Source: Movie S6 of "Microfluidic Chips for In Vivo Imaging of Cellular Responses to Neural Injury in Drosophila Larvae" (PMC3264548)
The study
The authors build microfluidic chips that hold living, intact third-instar Drosophila larvae still without conventional anaesthetics, and use them to film how neurons respond to injury over time scales from seconds to hours.

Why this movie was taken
It is the long-term time-lapse of one axon cut with a pulsed UV laser. RN2-Gal4 drives both markers in a single enteric motoneuron: mCD8-RFP (red) labels the axonal membrane, and GFP-moesin (GMA, green) labels F-actin. There is a single panel. Printed labels mark the proximal stump (left, the side still joined to the cell body) and the distal stump (right, the cut-off side); the arrow gives the anterograde direction. The paper does not identify the long line along the top. Each image is a projection of a 5-image stack, recorded once a minute on a spinning disk confocal. The printed clock, counted from the injury, runs from 7 h 1 min to 12 h 22 min. Scale bar probably 10 µm (given for the matching figure).

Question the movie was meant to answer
Do the shape and F-actin of the cut axon's two stumps change during these hours and, if so, when, where and how?

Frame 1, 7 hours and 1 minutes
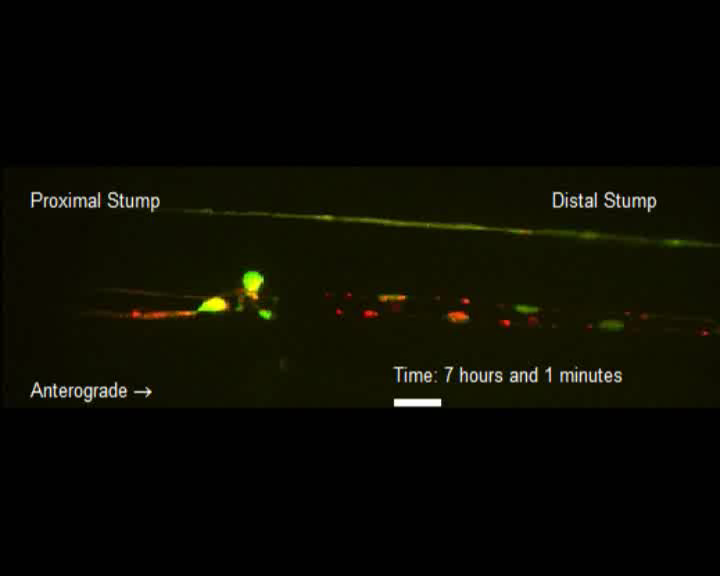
A motoneuron normally keeps its long axon alive from the cell body, with motors carrying membrane and proteins outward along microtubules while a cortical actin network supports the membrane. Here a laser has cut that supply line. The proximal stump can still receive new material and could reseal, retract or sprout, whereas the distal stump must survive on what it already holds. mCD8-RFP shows where axonal membrane persists, and GFP-moesin shows where F-actin gathers, so the movie can test whether and when either stump remodels.

Seven hours after injury, the two sides already differ. The proximal stump keeps thin, membrane-labelled processes that lead to swollen endings near the cut: a tapered bulb rich in both markers, a rounder, GFP-moesin-rich bulb off the axon's line, and smaller actin-rich spots. Anterogradely delivered material probably piles up here because it has nowhere further to go, although thick swellings also look brighter simply because they hold more cytoplasm.

Beyond a gap, the distal stump is mostly a row of separate beads, many with membrane marker alone and a few larger ones retaining GFP-moesin. This fits the fragmentation of Wallerian degeneration known from other severed axons, though faint links may go undetected. The unidentified line nearby remains continuous.

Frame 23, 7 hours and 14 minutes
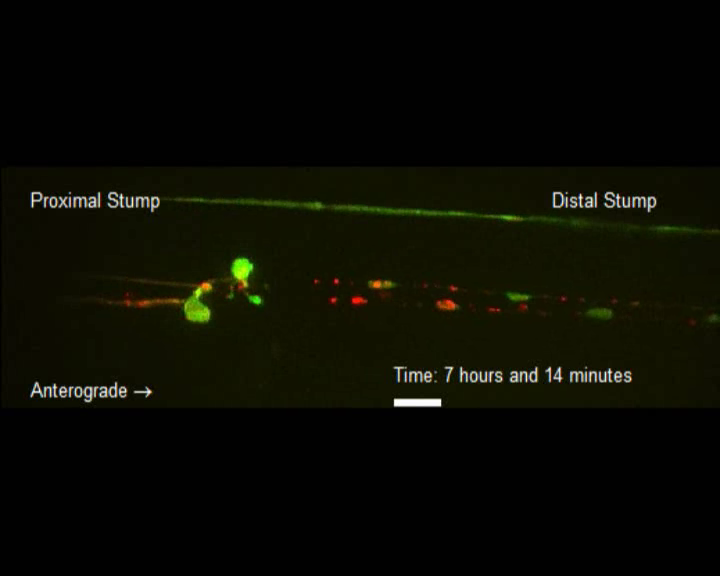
The proximal stump abruptly reshapes its tapered ending, showing that this side is still mechanically active seven hours after the cut. The ending holds its form until 7 h 9 min. By 7 h 10 min, within a single one-minute step, a rounded lobe has swollen about 3 µm out sideways where the axon joins it, and the lobe enlarges a little more by 7 h 14 min. Meanwhile the original bulb thins to a GFP-moesin-labelled strand tipped by a small membrane-rich knob, so the lobe was probably filled largely by cytoplasm moved from the old bulb rather than by newly delivered material.

Such rapid, smooth swelling resembles a bleb, in which contraction or pressure pushes cytoplasm through a weak patch of cortex. Actin-driven protrusion is also possible. The lobe's fairly even, dimmer GFP-moesin could include unbound reporter, so it need not mean new F-actin.

The neighbouring round bulb and the distal fragments keep their arrangement, apart from a shared tissue drift.

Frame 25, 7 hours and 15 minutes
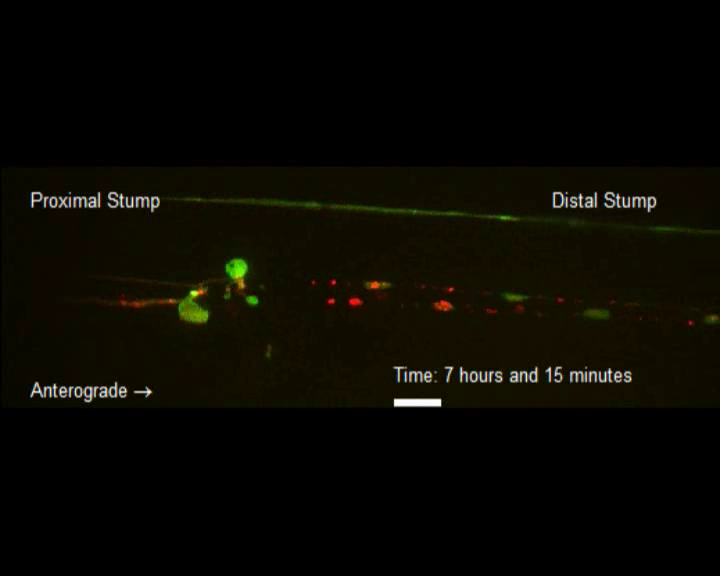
The proximal stump keeps drawing its old ending into the new lobe. Over this minute, the membrane-rich knob moves about a micrometre toward the lobe, while the strand between them shortens into a compact, GFP-moesin-bright spot and the lobe broadens slightly. This supports the earlier idea that the lobe fills with material from the old bulb. Actomyosin contraction in the neck could pull the knob in and squeeze cytoplasm into the lobe, but myosin is not labelled, and membrane tension might do the same.

The round bulb loses a small bump on its side and now shows a dark spot inside, where GFP-moesin is excluded. A vacuole or swollen organelle is possible, but the signal has dimmed across the field, including the uncut line, so a slight focus change may simply have exposed it. That dimming should not be read as F-actin loss.

The distal fragments keep their order and spacing, with no visible remodelling.

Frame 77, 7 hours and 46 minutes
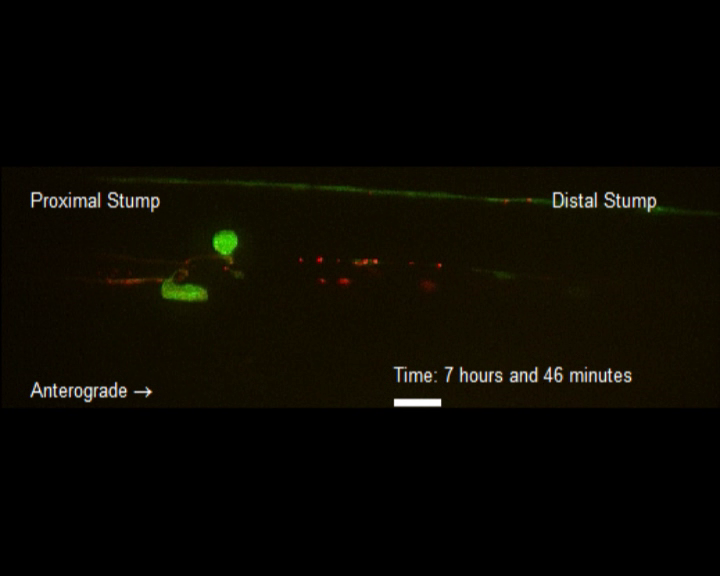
The proximal stump turns its new lobe into a longer, blunt-ended outgrowth pointing anterograde, so the swelling was not a short-lived bleb that pops out and retracts within minutes. Allowing for tissue drift, the lobe lengthens from about 6 to 10 µm, mostly at its distal-facing end and faster before about 7 h 31 min. It also flattens, so redistributed cytoplasm could account for much of the extension. GFP-moesin fills it, which fits actin-supported remodelling but cannot separate polymerisation from pressure-driven flow.

The old ending keeps its GFP-moesin-bright spot at 7 h 23 min, but loses it by about 7 h 30 min and becomes a thin, looped remnant, probably because its contents have drained into the lobe.

The round bulb stays compact. Its dark spot remains visible at 7 h 20 min but is gone by 7 h 25 min, compatible with a transient vacuole.

The distal fragments keep their order until 7 h 41 min; the abrupt loss of the farthest beads afterward probably reflects focus, not clearance.

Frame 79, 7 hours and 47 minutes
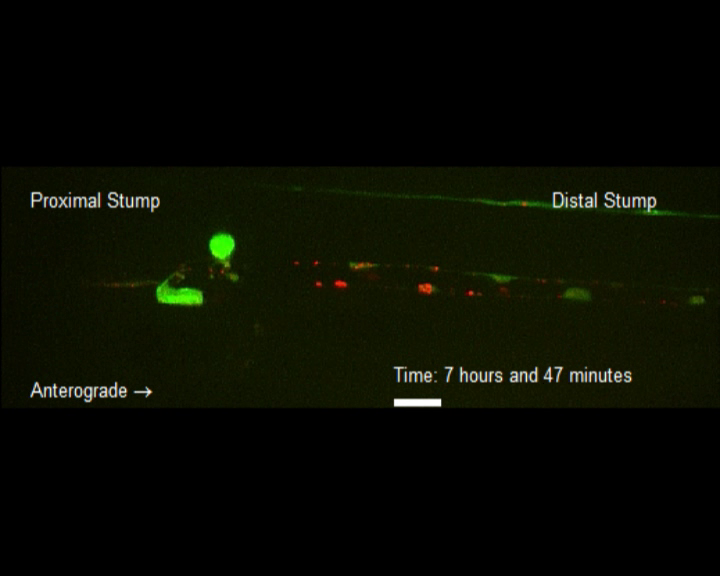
Neither stump visibly remodels in this minute. The proximal outgrowth stays about 10 µm long with the same blunt end, and the round bulb keeps its size, so elongation has at least paused at this time resolution. GFP-moesin brightens in both, but also in the uncut line, and distal fragments reappear all at once. A refocus explains this better than a burst of actin polymerisation, and the fading of the thin membrane processes behind the endings probably has the same cause.

The returning fragments support the earlier view that the farthest beads were out of focus rather than cleared. Nearly eight hours after the cut, the distal stump still holds membrane-rich beads and several larger swellings with GFP-moesin, lying in two roughly parallel rows. Faint strands join some of them, so parts of this side are beaded rather than fully separated. Degeneration is therefore well advanced, but its debris has not been removed, whether by glia or by other phagocytes, neither of which is labelled.

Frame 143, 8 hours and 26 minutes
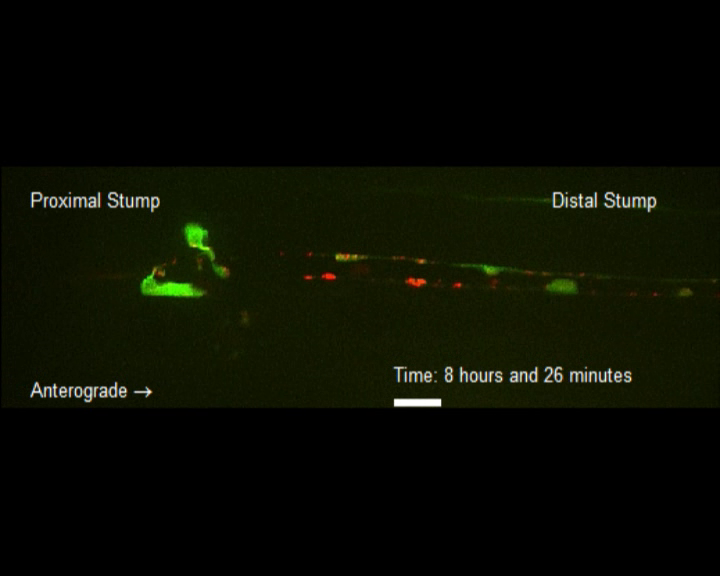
The proximal stump resumes growth at one ending and deforms another, so the earlier halt was only a brief pause. The outgrowth lengthens anterograde from about 10 to nearly 14 µm, mostly before 8 h 7 min, and its blunt end tapers. GFP-moesin still fills it, so actin polymerisation and cytoplasmic flow both remain possible.

The round bulb changes more slowly at first, becoming angular as its neck lengthens and the small ending beyond swells, with membrane marker at its tip. Between 8 h 19 min and 8 h 26 min the bulb shrinks into a notched body, and the neck stands out as a GFP-moesin-bright strand. Cortical contraction or tension probably drives this, much as in the first ending. However, the small ending does not visibly enlarge during this step, so where the contents went is unclear. The uncut line fades too, so focus explains some dimming but not the new shape.

The distal stump also begins to shift. The spacing between the two beads nearest the gap widens from about 4 to 6 µm, partly because the second moves anterograde toward the next, larger fragment from about 8 h 12 min. The other fragments keep their order, with no clear clearance. A remaining membrane strand that shortens, or an unlabelled phagocyte, could move it.

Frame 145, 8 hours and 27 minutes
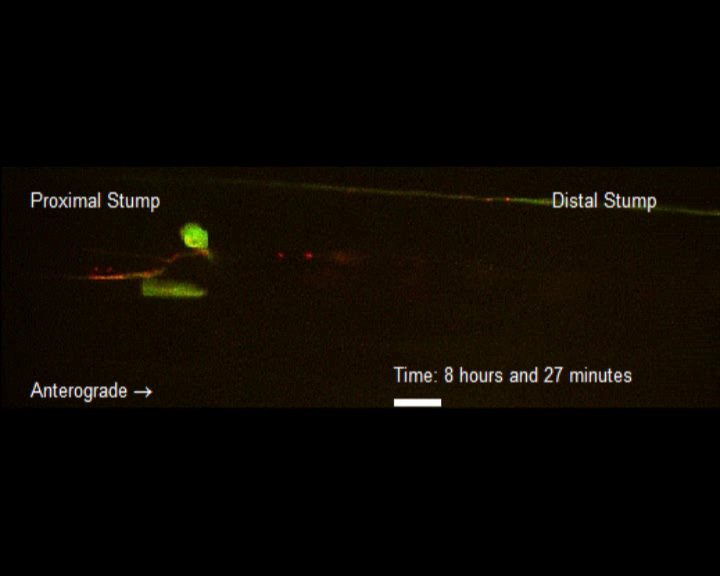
Neither stump shows convincing remodelling in this minute; the stack has probably refocused to another depth. Nearly all distal fragments disappear at once while the uncut line becomes sharp along its length, a pattern that clearance or F-actin loss in the cut axon would not produce. The two membrane-rich beads nearest the gap remain.

This depth shows better how the proximal stump is supplied. A thin process rich in mCD8-RFP runs from the cell-body side toward the base of the outgrowth, and a finer, kinked branch leads on to the round bulb. Membrane continuity with the parent axon therefore probably survives, leaving a route for new material, though transport itself is not shown. Two small membrane spots beside the process could be vesicles or shed fragments.

The outgrowth remains nearly 14 µm long. The round bulb looks fuller and has lost its notch, so its shrinkage by 8 h 26 min, which I attributed to contraction or tension, may have been partly a focus effect.

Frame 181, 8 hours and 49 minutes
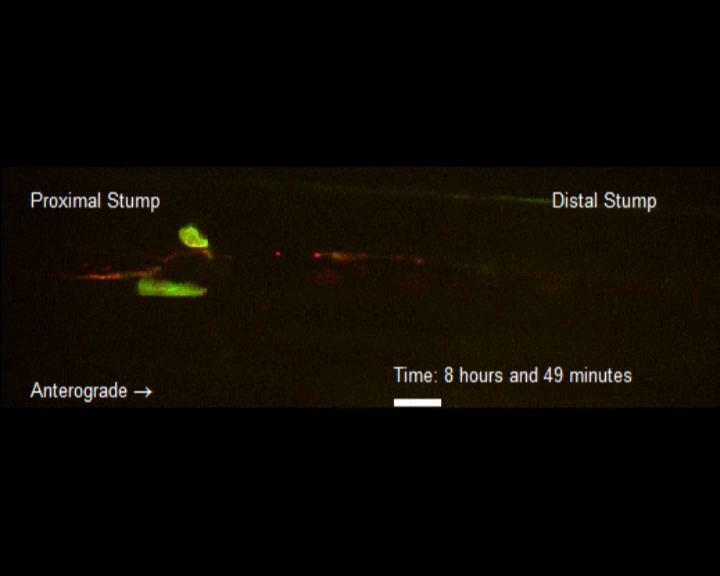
The proximal stump nearly stops advancing and makes small changes of shape. The outgrowth gains only about 1 µm in 22 minutes, far less than during its earlier growth, with the change shared between base and tip after allowing for drift. GFP-moesin still fills it, so the slowing does not come with visible loss of F-actin. From about 8 h 34 min its base reaches up toward the membrane-rich process, supporting the idea that the parent axon feeds it.

The round bulb gradually hollows along its distal-facing side and becomes angular. However, distal fragments return as the uncut line fades, indicating a slow focal drift, so the notch may partly be a fixed three-dimensional shape seen at another depth.

In the distal stump, the second bead from the gap continues its shift, moving away from the first by about 2 µm more. Most of this is its own anterograde movement toward the next, larger fragment, which holds its place. Recoil of a remaining membrane strand or pulling by a phagocyte could do this; a tilted fragment entering focus is less likely, because the bead stays sharp throughout. Clearance is still not evident.

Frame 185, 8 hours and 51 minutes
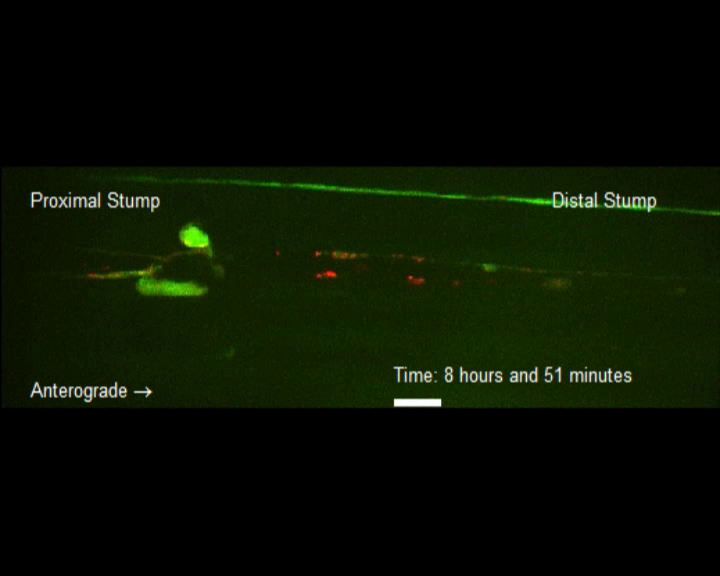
Neither stump visibly remodels in these two minutes, and the proximal outgrowth keeps its length of about 15 µm, so its advance remains stalled. GFP-moesin brightens in the round bulb, but also in the uncut line and the background, while the second row of distal beads reappears in one step. A refocus, probably with a change in signal level, explains this better than actin assembly. The bulb's notch partly fills at the same moment, so it is at least partly a matter of depth.

The proximal stump's wiring is clearer here. GFP-moesin and membrane marker run together along the process to the outgrowth's base, consistent with a continuous supply route. A second, fainter process leads toward the round bulb, so my earlier description of its stalk as a branch of the outgrowth's process may be wrong. With two rows of beads beyond the gap, this could even mean two labelled axons: RN2-Gal4 lines drive expression in both the aCC and RP2 motoneurons (PMC1679800), though a branched axon is not excluded.

In the distal stump, the displaced second bead keeps its new position through the refocus, making real movement more likely than a tilt effect. The returning second row has changed too: its two leading beads, 4-5 µm apart when last sharp at 8 h 26 min, now lie little more than 2 µm apart. Nearly nine hours after injury the fragments are therefore being drawn together, by shortening strands or by unlabelled neighbours, without evident clearance.

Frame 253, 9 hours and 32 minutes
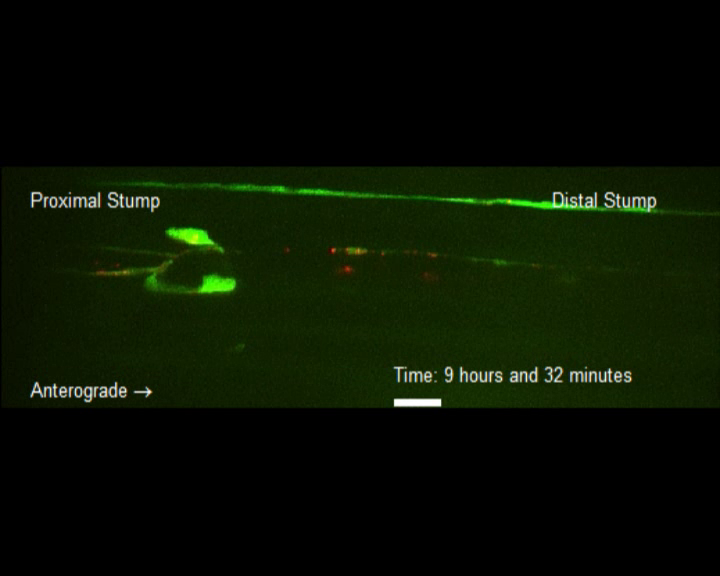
The proximal stump resumes advancing and reorganises its outgrowth into a thin shaft carrying a terminal bulb. The outgrowth lengthens from about 15 to nearly 20 µm, mostly by 9 h 5 min, so the stall was another pause. The middle has already thinned by 8 h 58 min while GFP-moesin-rich material collects in the distal-facing end; the base keeps a smaller, dimming swelling. Cytoplasm probably flowed forward, helped perhaps by cortical contraction behind it. At 9 h 5 min GFP-moesin outlines the shaft's edges, consistent with cortical F-actin around an emptied interior. The shaft then fades, through thinning or loss of reporter. A blunt bulb resembles a retraction bulb more than a spread growth cone, yet this one has moved forward.

The round bulb flattens into a spindle, sending its main extension back toward the cell body, so growth is not uniformly anterograde. Its stalk seems to meet both parent-side processes, making my branch interpretation plausible again.

Distal fragments keep their order; the second row's fading probably reflects focus.

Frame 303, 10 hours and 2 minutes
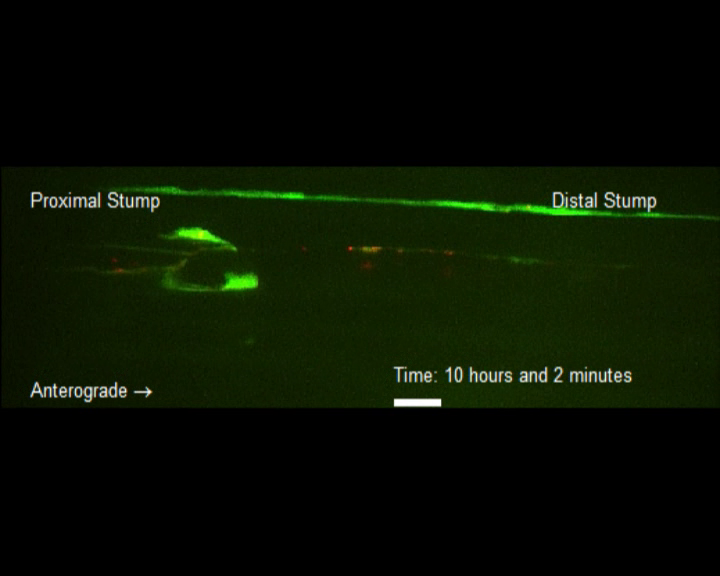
The proximal stump slows its advance while it goes on drawing out both endings. Relative to the distal fragments, the outgrowth's tip gains only a little over 1 µm, mostly by 9 h 42 min. The back of its GFP-moesin-rich bulb also moves forward, so the bulb shortens slightly and the shaft lengthens, which fits continued cytoplasmic flow toward the tip. By 9 h 52 min GFP-moesin lines both edges of part of the shaft, supporting the idea of a cortical actin shell around an emptied core, although polymerised filaments cannot be told from redistributed reporter.

The spindle, formerly the round bulb, thins and extends its cell-body-facing end by several micrometres into a tapering tail. Its membrane-rich spot shifts about 2 µm the same way, while its distal point barely moves. Tension, adhesion or retrograde extension of a new process could do this.

The distal fragments keep their spacing ten hours after injury, with no evident clearance; the second row's fading again probably reflects focus.

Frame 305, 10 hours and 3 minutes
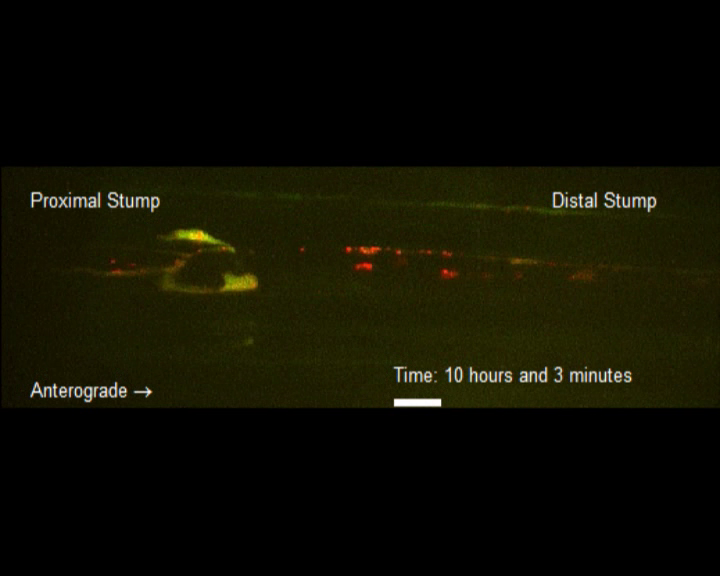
Neither stump visibly remodels in this minute. The proximal outgrowth keeps its shaft, blunt terminal bulb and length, and the spindle keeps its tapering tail, so any advance has again fallen below what one minute can show. GFP-moesin drops in both endings, but also drops steeply in the uncut line, while mCD8-RFP and its background rise together. A refocus with a changed signal balance explains this better than sudden actin disassembly or membrane delivery.

The stronger membrane signal shows that both endings hold mCD8-RFP as well as GFP-moesin, so the proximal stump is probably remodelling membrane-rich endings rather than bare accumulations of actin. Membrane spots also line the parent-side process, possibly vesicles or local swellings, though their transport is not shown.

In the distal stump, the second row returns, supporting focus rather than clearance. It has not stayed quite where it was: its leading pair, still about 2 µm apart, lies roughly 2 µm farther anterograde relative to the upper row than at 8 h 51 min, so the debris has slowly shifted. A tilt of the axon between depths could add to this. Ten hours after injury, membrane fragments still persist, and one elongated swelling farther out retains both markers.

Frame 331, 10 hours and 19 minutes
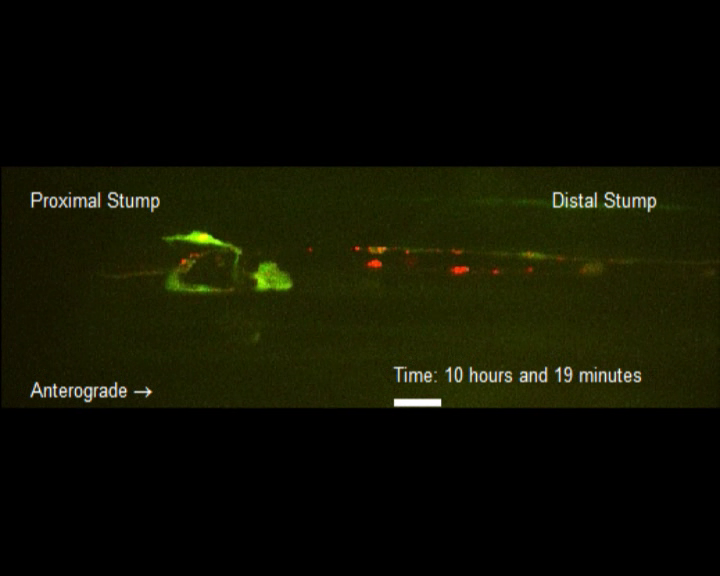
The proximal stump drives its terminal bulb forward until it loses its visible connection to the shaft. The bulb holds its shape until about 10 h 11 min. By 10 h 13 min it raises a side lobe at its distal-facing end, then rounds up and advances, reaching about 5 µm relative to the distal fragments, nearly half of it in the minute to 10 h 17 min. Its rear moves nearly as far as its front, so this is translocation more than stretching. At 10 h 16 min a narrow, membrane-rich neck still links bulb and shaft; by 10 h 19 min a gap of 3-4 µm separates them. The bulb may have pinched off, or a tether too thin to see may remain. Protrusion could pull it forward, contraction or pressure could push it, or an unlabelled cell could carry it.

A GFP-moesin strand also joins the spindle's distal point to the rear of the bulb at 10 h 13 min. It comes into view as the uncut line fades, so refocusing probably revealed an existing bridge. As the bulb advances, the bridge bends toward it until 10 h 16 min, then stays behind near the shaft's end, so the bulb seems to pull free of both endings.

The distal fragments keep their order, without evident clearance.

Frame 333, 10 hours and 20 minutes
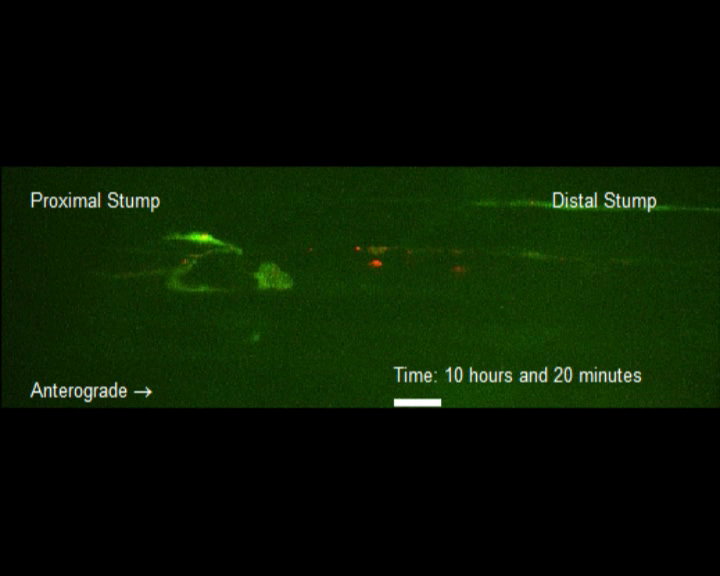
Neither stump convincingly remodels in this minute. The detached-looking bulb keeps its shape and place, and the gap behind it persists although the focus has shifted, as shown by the uncut line sharpening while most distal fragments fade together. An out-of-focus shaft therefore explains the gap less well, but a small nub with some membrane marker still points back from the bulb, so a tether too thin to see remains possible. The bulb's weaker GFP-moesin comes with dimming of the neighbouring endings, so it is not evidence of F-actin loss.

The strand hanging from the spindle's distal point disappears in the same step. This fits my suggestion that its visibility depends on depth, although a break cannot be excluded. The faint process carrying both markers is seen again, running from the parent-side membrane spots to the spindle's distal point, so the spindle probably has its own link to the parent axon and need not depend on that strand.

The two distal beads nearest the gap hold their positions, with no evident clearance.

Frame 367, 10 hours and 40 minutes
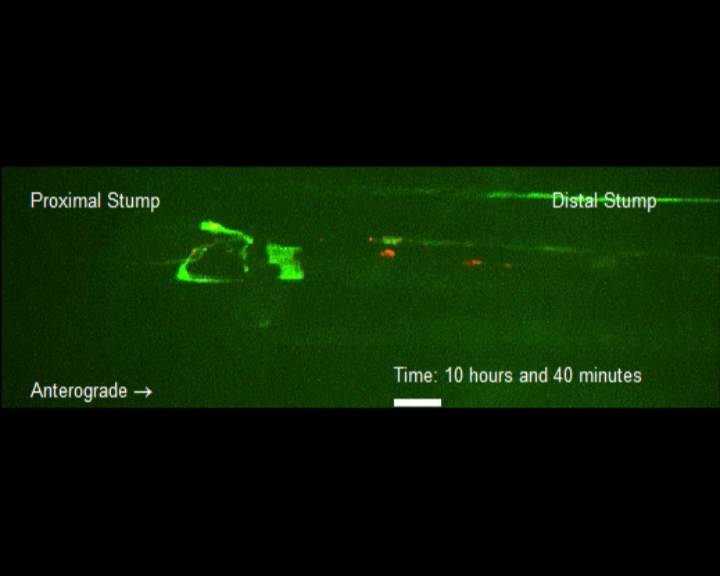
The proximal stump stops advancing and instead reshapes its endings. The detached-looking bulb keeps its place relative to the distal fragments but extends about 1.5 µm sideways. It squares off by 10 h 30 min and becomes a notched, angular block by 10 h 37 min. It is therefore still being deformed without a visible link. Its own F-actin cortex may contract and spread, or it may be moulded by unlabelled neighbours.

The spindle keeps its cell-body-facing tail until 10 h 28 min; the tail then fades and is gone by 10 h 33 min, leaving a blunt end. The last part goes in the same minute as the thin parent-side processes, so a change of depth explains at least some of the loss, and real withdrawal is not established.

A GFP-moesin strand again hangs from the spindle's distal point toward the shaft. Only a stub shows until 10 h 28 min, then about 6 µm appears at once at 10 h 29 min, later looking beaded. Growth of that length would hardly be so abrupt, and other small structures appear in the same step, so a bridge already present has probably come back into focus. A small gap at the shaft makes its continuity uncertain.

The distal fragments nearest the gap keep their order, without evident clearance.

